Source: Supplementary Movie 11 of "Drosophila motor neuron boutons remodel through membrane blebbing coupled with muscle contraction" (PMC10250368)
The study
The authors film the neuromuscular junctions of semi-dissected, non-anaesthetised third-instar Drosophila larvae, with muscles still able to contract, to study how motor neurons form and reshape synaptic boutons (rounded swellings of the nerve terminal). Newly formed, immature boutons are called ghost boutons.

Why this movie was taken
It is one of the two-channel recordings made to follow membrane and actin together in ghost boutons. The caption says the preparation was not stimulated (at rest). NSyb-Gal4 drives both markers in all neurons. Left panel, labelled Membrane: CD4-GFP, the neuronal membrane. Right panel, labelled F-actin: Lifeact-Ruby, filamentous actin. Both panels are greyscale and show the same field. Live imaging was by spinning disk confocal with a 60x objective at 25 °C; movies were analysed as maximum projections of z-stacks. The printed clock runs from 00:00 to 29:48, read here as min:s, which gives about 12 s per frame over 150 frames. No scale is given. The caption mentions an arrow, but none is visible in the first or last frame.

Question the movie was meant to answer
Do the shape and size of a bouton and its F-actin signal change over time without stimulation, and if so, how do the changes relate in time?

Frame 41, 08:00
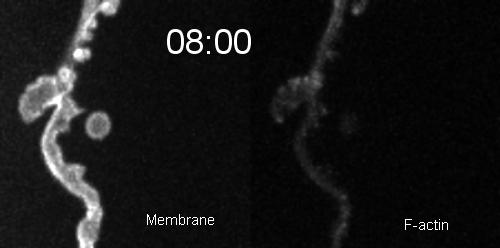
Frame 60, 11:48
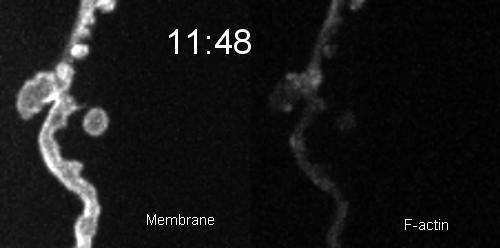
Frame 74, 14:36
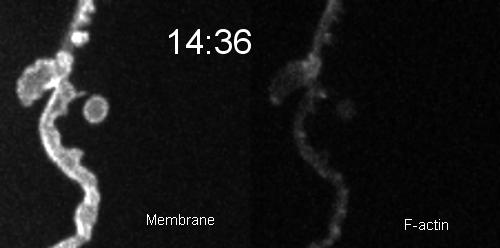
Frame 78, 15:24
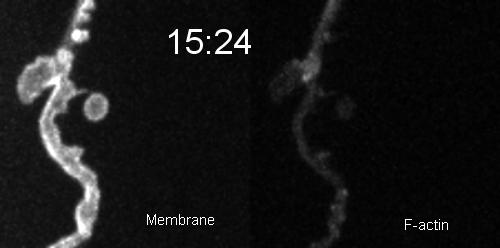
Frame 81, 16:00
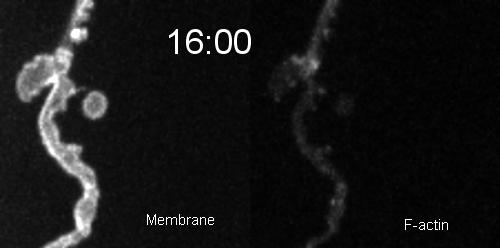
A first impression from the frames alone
Short actin bursts at the neck root pass without effect; a long one comes before narrowing. In the frames a Lifeact spot recurs at the same site (for example 02:48, 07:00-07:36, 08:36, 10:36, 18:00-18:24) with no lasting change in the bouton. From 21:24 it stays on, at first no brighter than earlier bursts, and fast narrowing follows within about a minute. Inference: duration or cumulative assembly, rather than peak brightness, may decide whether actin spreads into the neck, as in an excitable or gated system. There is only one sustained event, so this could be coincidence.

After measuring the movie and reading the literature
Actin flickers at bouton root before shrinkage
In one nerve-terminal swelling, actin repeatedly flared at the root of its stalk, and fast narrowing began early in the longest flare, but most of that flare came during or after the narrowing and the swelling had already been shrinking slowly for several minutes.

The decisive test, whether burst duration, peak or integral predicts shape change, cannot be run here: there is one sustained event in one bouton.

A round ghost bouton hangs from a motor nerve branch by a thin neck. The first reader saw actin flare at the neck root without effect, then stay on shortly before narrowing, and proposed that duration or cumulative actin decides. The flares are real: ten earlier runs of 36-96 s peak at 58-107 grey levels, without a step like the late one. From frames 106-108 the spot stays bright to about frame 120. Fast narrowing begins at frame 110-112, 24-60 s later.

The comparison behind the inference is partly misleading, because most of the long burst comes during or after narrowing. The brightest value, at frame 117, came with 87% of narrowing done. At the knee the burst's peak equalled earlier ones. Its age was already greatest at threshold 45 (12-13 against 8 frames), ahead by at most one frame at 60-80, and shorter than before at 50. Running means over 5-12 frames were 14-23% above earlier maxima. Cumulative actin is therefore a possible but thin discriminator, duration a weaker one.

The bouton was also not at rest: it had been narrowing since about frame 77. That slow knee falls at the end of two weak bursts, and the bursts at 91-93 and 100-103 were followed by slightly more narrowing than the trend, so earlier flares may not be wholly without effect.

In Movie 12, base actin persists for about 35 minutes with slow shrinkage that was fastest before the base spot formed, although a neck streak already existed. Its distal bouton doubled its actin with little shrinkage. In Movie 7 a base punctum lasts ten minutes while a bouton forms (by eye). These settings differ and do not exclude a rule at this neck. None of five other movies repeats the sequence.

The simplest reading is that ordinary presynaptic patches, of durations close to the published 48.0 +/- 45.6 s, flicker here, and that a larger build-up belongs to remodelling already under way. Patch identity and causal order are untested.

The authors partly show this: Supplementary Fig. 8 plots two early foundation peaks with flat bouton actin, then foundation actin falling as bouton actin rises. It omits 03:36-21:48 and any width trace. That persistent pulses hold shape change is known for myosin in fly gastrulation. What remains new is the order of events in one bouton. Interest is low.

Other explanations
1. Duration gates narrowing, 0.08. For: longest run in the record; already longest at the knee at threshold 45. Against: at thresholds 60-80 it leads earlier runs by only 0-1 frame, at 50 it is shorter; base actin lasting minutes in Movie 12 (measured) and Movie 7 (by eye), in other settings, gave no fast narrowing.
2. Cumulative actin over about a minute gates narrowing, 0.14. For: integral and 5-12 frame means above all earlier values. Against: margin depends on the chosen baseline and start; one event; slow shrinkage came first.
3. Coincidence of an independent long patch with ongoing shrinkage, 0.15. For: one event; AR(2) P=0.21 at threshold 50. Against: P=0.001 at threshold 80; actin then appears in neck and bouton.
4. Artefact of drift, focus, bleaching or arrows, 0.05. Against: registered measurement; nearby branch trace 26 to 36 while the root exceeds 100; spot clear of the arrow. A membrane-channel control at the root itself was not reported.

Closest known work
Nearest: PMC8321554 (opened, passages): transient Lifeact/GMA patches at resting fly NMJ, WASp-dependent, mean 48.0 +/- 45.6 s, many linked to endocytosis. Same kind and similar duration; in the passages read, no bouton shrinkage.
PMC10250368 (source, opened): same bouton; early pulses and later handover plotted in Supplementary Fig. 8; no duration or threshold claim found.
PMC4445457 (opened, passages): in fly gastrulation, myosin is more persistent in pulses whose shape change is kept, and amplitude matters too. Same logic, but epithelium, myosin, hundreds of pulses.
PMC6709223, PMC9388202 (not opened, listings only).
Left as new: for one bouton, the order slow shrinkage, root rise, fast narrowing, brightest root actin.

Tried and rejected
First root trace contaminated by arrow pixels, replaced in a check. Lagged correlation of root actin with narrowing rate: no consistent relation before the event, and at most 0.38 over frames 21-150, with narrowing leading root actin by two frames. Junction of the large lobed bouton: actin runs up to 27 frames above 80, no shape change noticed by eye but its shape was not measured and its baseline is brighter, so weak evidence. Movie 12: proximal radius 15.4 to 10.6 px, fastest before the base spot forms near frame 57, but an actin streak along its neck was already present by frames 25-45 and frames 1-16 were lost to tracking, so it is not a clean counterexample.
My earlier statement that the late burst was no longer than earlier ones at the knee held at threshold 50 only and is withdrawn.

